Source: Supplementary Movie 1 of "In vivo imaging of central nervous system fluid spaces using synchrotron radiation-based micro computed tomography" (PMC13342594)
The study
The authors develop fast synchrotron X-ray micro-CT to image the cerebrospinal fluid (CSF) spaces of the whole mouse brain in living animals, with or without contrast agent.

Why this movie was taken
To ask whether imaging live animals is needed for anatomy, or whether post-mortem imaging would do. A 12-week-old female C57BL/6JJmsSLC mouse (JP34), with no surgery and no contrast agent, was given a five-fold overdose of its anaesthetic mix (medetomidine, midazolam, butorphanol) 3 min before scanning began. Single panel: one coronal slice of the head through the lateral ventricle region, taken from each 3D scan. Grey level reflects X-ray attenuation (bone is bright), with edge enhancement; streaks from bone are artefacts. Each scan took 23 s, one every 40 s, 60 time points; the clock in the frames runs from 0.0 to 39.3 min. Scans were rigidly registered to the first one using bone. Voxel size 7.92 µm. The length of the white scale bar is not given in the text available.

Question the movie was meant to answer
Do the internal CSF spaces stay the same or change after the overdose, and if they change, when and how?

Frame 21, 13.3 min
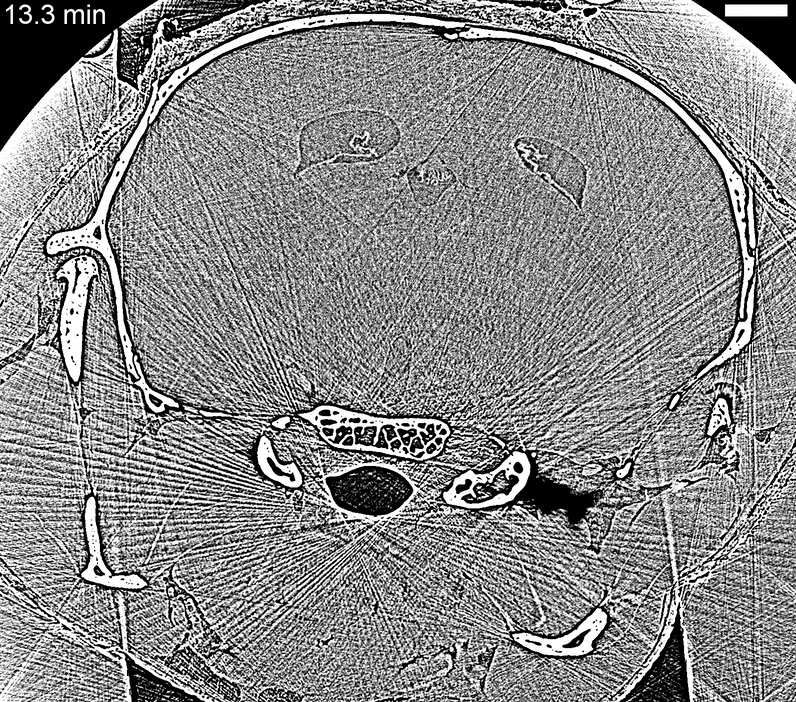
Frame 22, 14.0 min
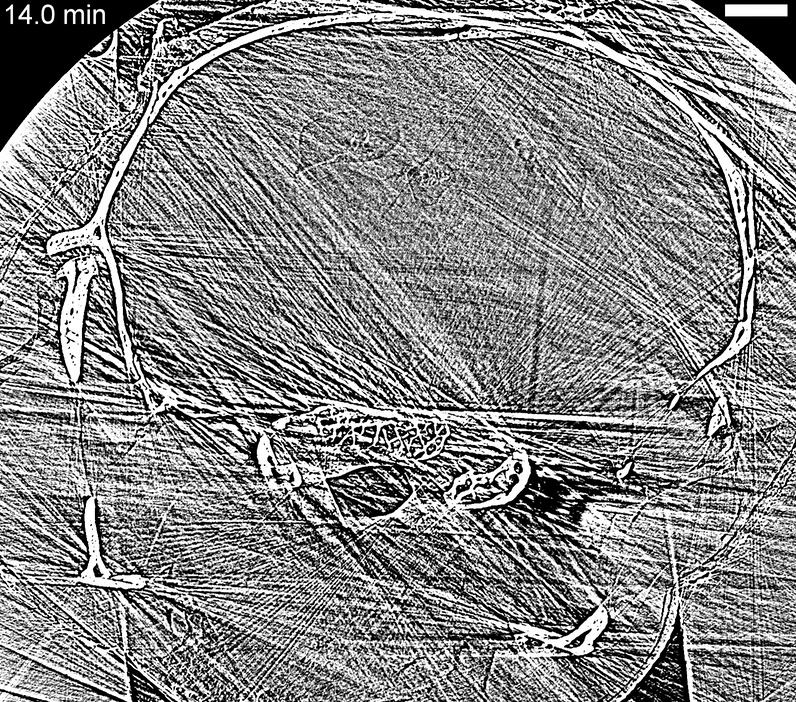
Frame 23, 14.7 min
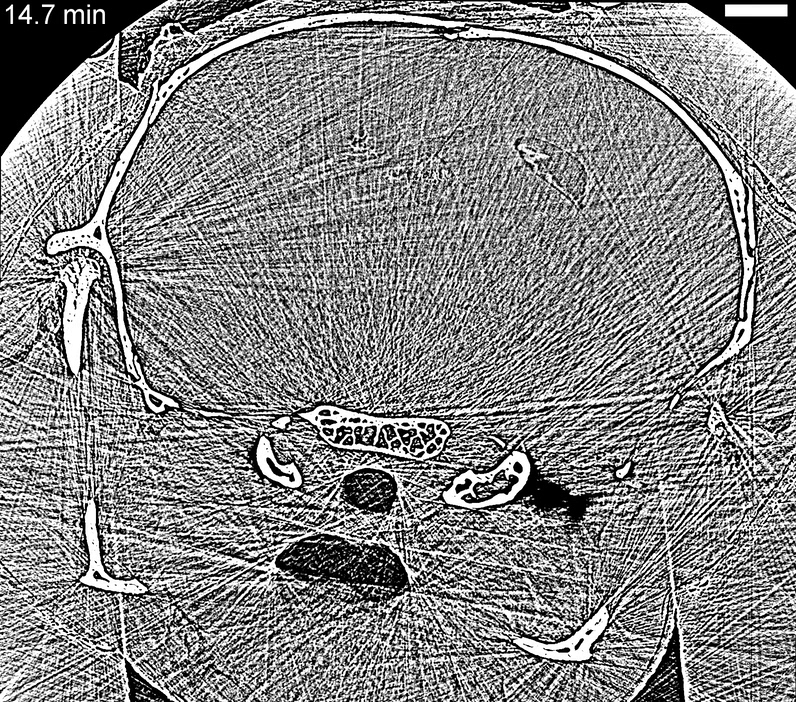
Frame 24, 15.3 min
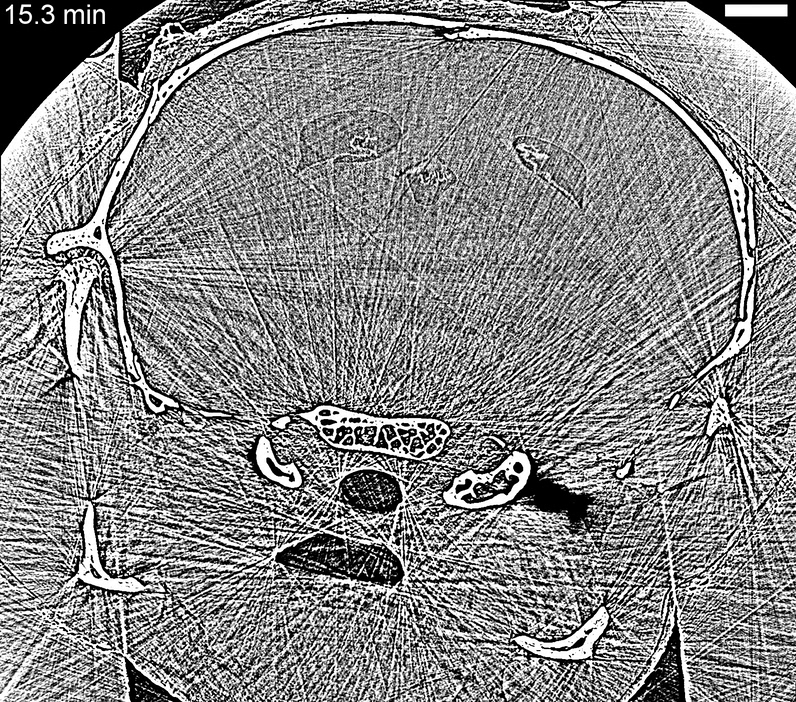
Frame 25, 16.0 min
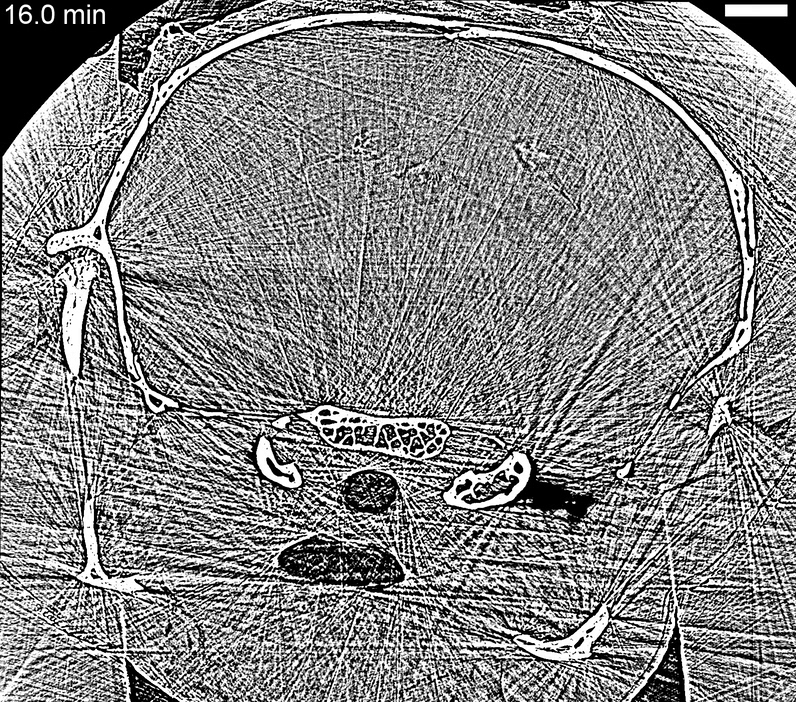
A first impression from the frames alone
CSF spaces hold their size for about 16 min after overdose, then shrink gradually once agonal movement ends. Seen: the wider lateral ventricle and dorsal third ventricle keep their areas to about 1% through 13.3 min. The head, jaw and throat then move until 18.6 min. The third ventricle is about 5% smaller at 20.0 min and loses about a quarter by the end, with aligned bone and no visible step. Established: loss of perfusion stops ion pumps, so cells swell and CSF can enter tissue. Inference: circulation probably failed around the movement phase, and shrinkage marks ischaemic water uptake rather than the drug itself. A fall in cerebral blood volume at arrest might be expected to let CSF spaces widen first, but no widening is seen in this slice. The onset could serve as an internal marker of terminal depolarization.

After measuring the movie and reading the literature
Brain fluid spaces shrink from around last breaths
In one image slice of one mouse given an anaesthetic overdose, the fluid-filled brain cavities showed no loss of size until the final breaths, then shrank steadily from about the time breathing stopped, earlier than the paper's text says.

What cannot be tested comes first. This is one slice of one mouse with no blood pressure, heart, electrical or temperature record, so the cause of the shrinkage, and whether brain moved through the slice, cannot be settled here.

The observation holds. After an anaesthetic overdose, 3 of 3 ventricular cross-sections show no loss until the terminal breaths and then shrink gradually: the lateral ones by 8-9% and the third ventricle by about 23% at 39 min. The third ventricle's last 6 min are uncertain and absolute losses are not calibrated, since an imposed 10% loss reads as 4-8%. The skull stays registered and a bone edge moves at most 0.4 px against 4-5 px for third-ventricle walls. Frames 22-29 are unreadable.

Flatness beforehand holds for 2 of 3: the narrow lateral ventricle rises about 5% while both lateral ventricles slide sideways. Part of the early third-ventricle loss is a small upward brain shift, and a thin cleft beside it fades across the unreadable interval.

Timing is the modest addition. Broken-line onsets are 18.9-21.9 min, and a 29-min onset fits worse in 3 of 3. About 27-40% of the loss has happened by 26-28 min. The text says 'first evident' at 29 min; the legend says after the movement. Judging by eye and fitting differ, so this refines the paper. The exact start may lie in the hidden frames.

The cause is inferred. Tissue swelling at the expense of CSF is the best guess (about 55%). Ventricle edges fade by 40-47%, and mouse MRI shows CSF tracer entering the brain surface and tissue perivascular spaces after overdose death. Against it, choroid plexus detail and one of three extracranial soft-tissue regions also lose detail, bulk grey shows no clean trend, and human grey-matter attenuation rose after death. Slice movement and CSF drainage remain open. The suggested depolarization marker has no support.

Shrinkage alone is not specific to death: a ventricle in a living, infused mouse lost about 17-19% of area in 2 of 2 planes, perhaps as infusion distension relaxed (untested). No other movie opened shows a death (0 of 2); the only repeat is the paper's before/after pair in a second mouse, Fig. 3.

Verdict: real and already in the source paper. Human post-mortem CT shows the same direction hours later. What is left is an earlier, measured onset in one animal.

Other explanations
1. CSF leaves or redistributes as secretion, pulsation and pressure fail, without tissue uptake (about 20%). For: one slice cannot say where fluid goes; Fig. 3 shows narrowing along the ventricles. Against: it does not by itself explain edge fading, though that fading is not specific.
2. Brain moving through the slice, or wall tilt, as main cause (about 15%). For: sideways slide before death, about 1 px upward shift at arrest, vanishing cleft, choroid plexus shape change, fading edges, and a vessel line whose contrast rises from about 14 to 80 grey (mask chosen on late frames, and whole-patch detail rises only 17 to 22). Against: gradual loss in 3 of 3 sections with bone fixed; 3D volumes shrink in the second mouse.
3. Cooling or other post-mortem tissue change (about 5%); temperature unavailable.
4. Drug effect before arrest (under 3%): LLV and V3 show no loss in 13 min of overdose.
5. Tracking bias from fading walls (under 3% as main cause): affects V3 after frame 50 most; the loss is also visible by eye.

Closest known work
Nearest: PMC13342594 (source, opened): same movie and same post-breath shrinkage. Left as new: a time curve, onset nearer 19-22 than 29 min, and edge fading of unclear cause.
PMC6338719 (opened): ket/med overdose in mice; tracer enters perivascular spaces within minutes of death. Same setting and time scale; the passages read do not measure ventricle size.
PMC8523388 (opened): human lateral ventricle volume falls from about 5.5 h to 273 h after death, citing Hasegawa at 2-24 h. Same direction, far later.
PMC4664263 (opened): human third ventricle narrower within 20 h after death than before; no correlation with time after death.
PMC11163777 (opened): review of ischaemic oedema; suggests cell swelling and possible refill of ISF from CSF.
Mestre 2020 (PMC7375109) could not be opened; known from citations only.

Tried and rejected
First contour script failed, fixed in a check. Bulk lumen-minus-tissue grey: too noisy. Landmark patches lost lock after arrest at several corners, not used for areas. Early widening at arrest: LLV 101.7% at frame 24 is motion-streaked and 100.5% at 19.3 min equals early baseline values, so neither shown nor excluded in frames 22-29. Edge fading as a clean water signal: weakened by a check. Movie 2 as living control: segmentation unstable. Nine literature searches: no minute-scale ventricle curve through death among the hits, which is not proof of absence.

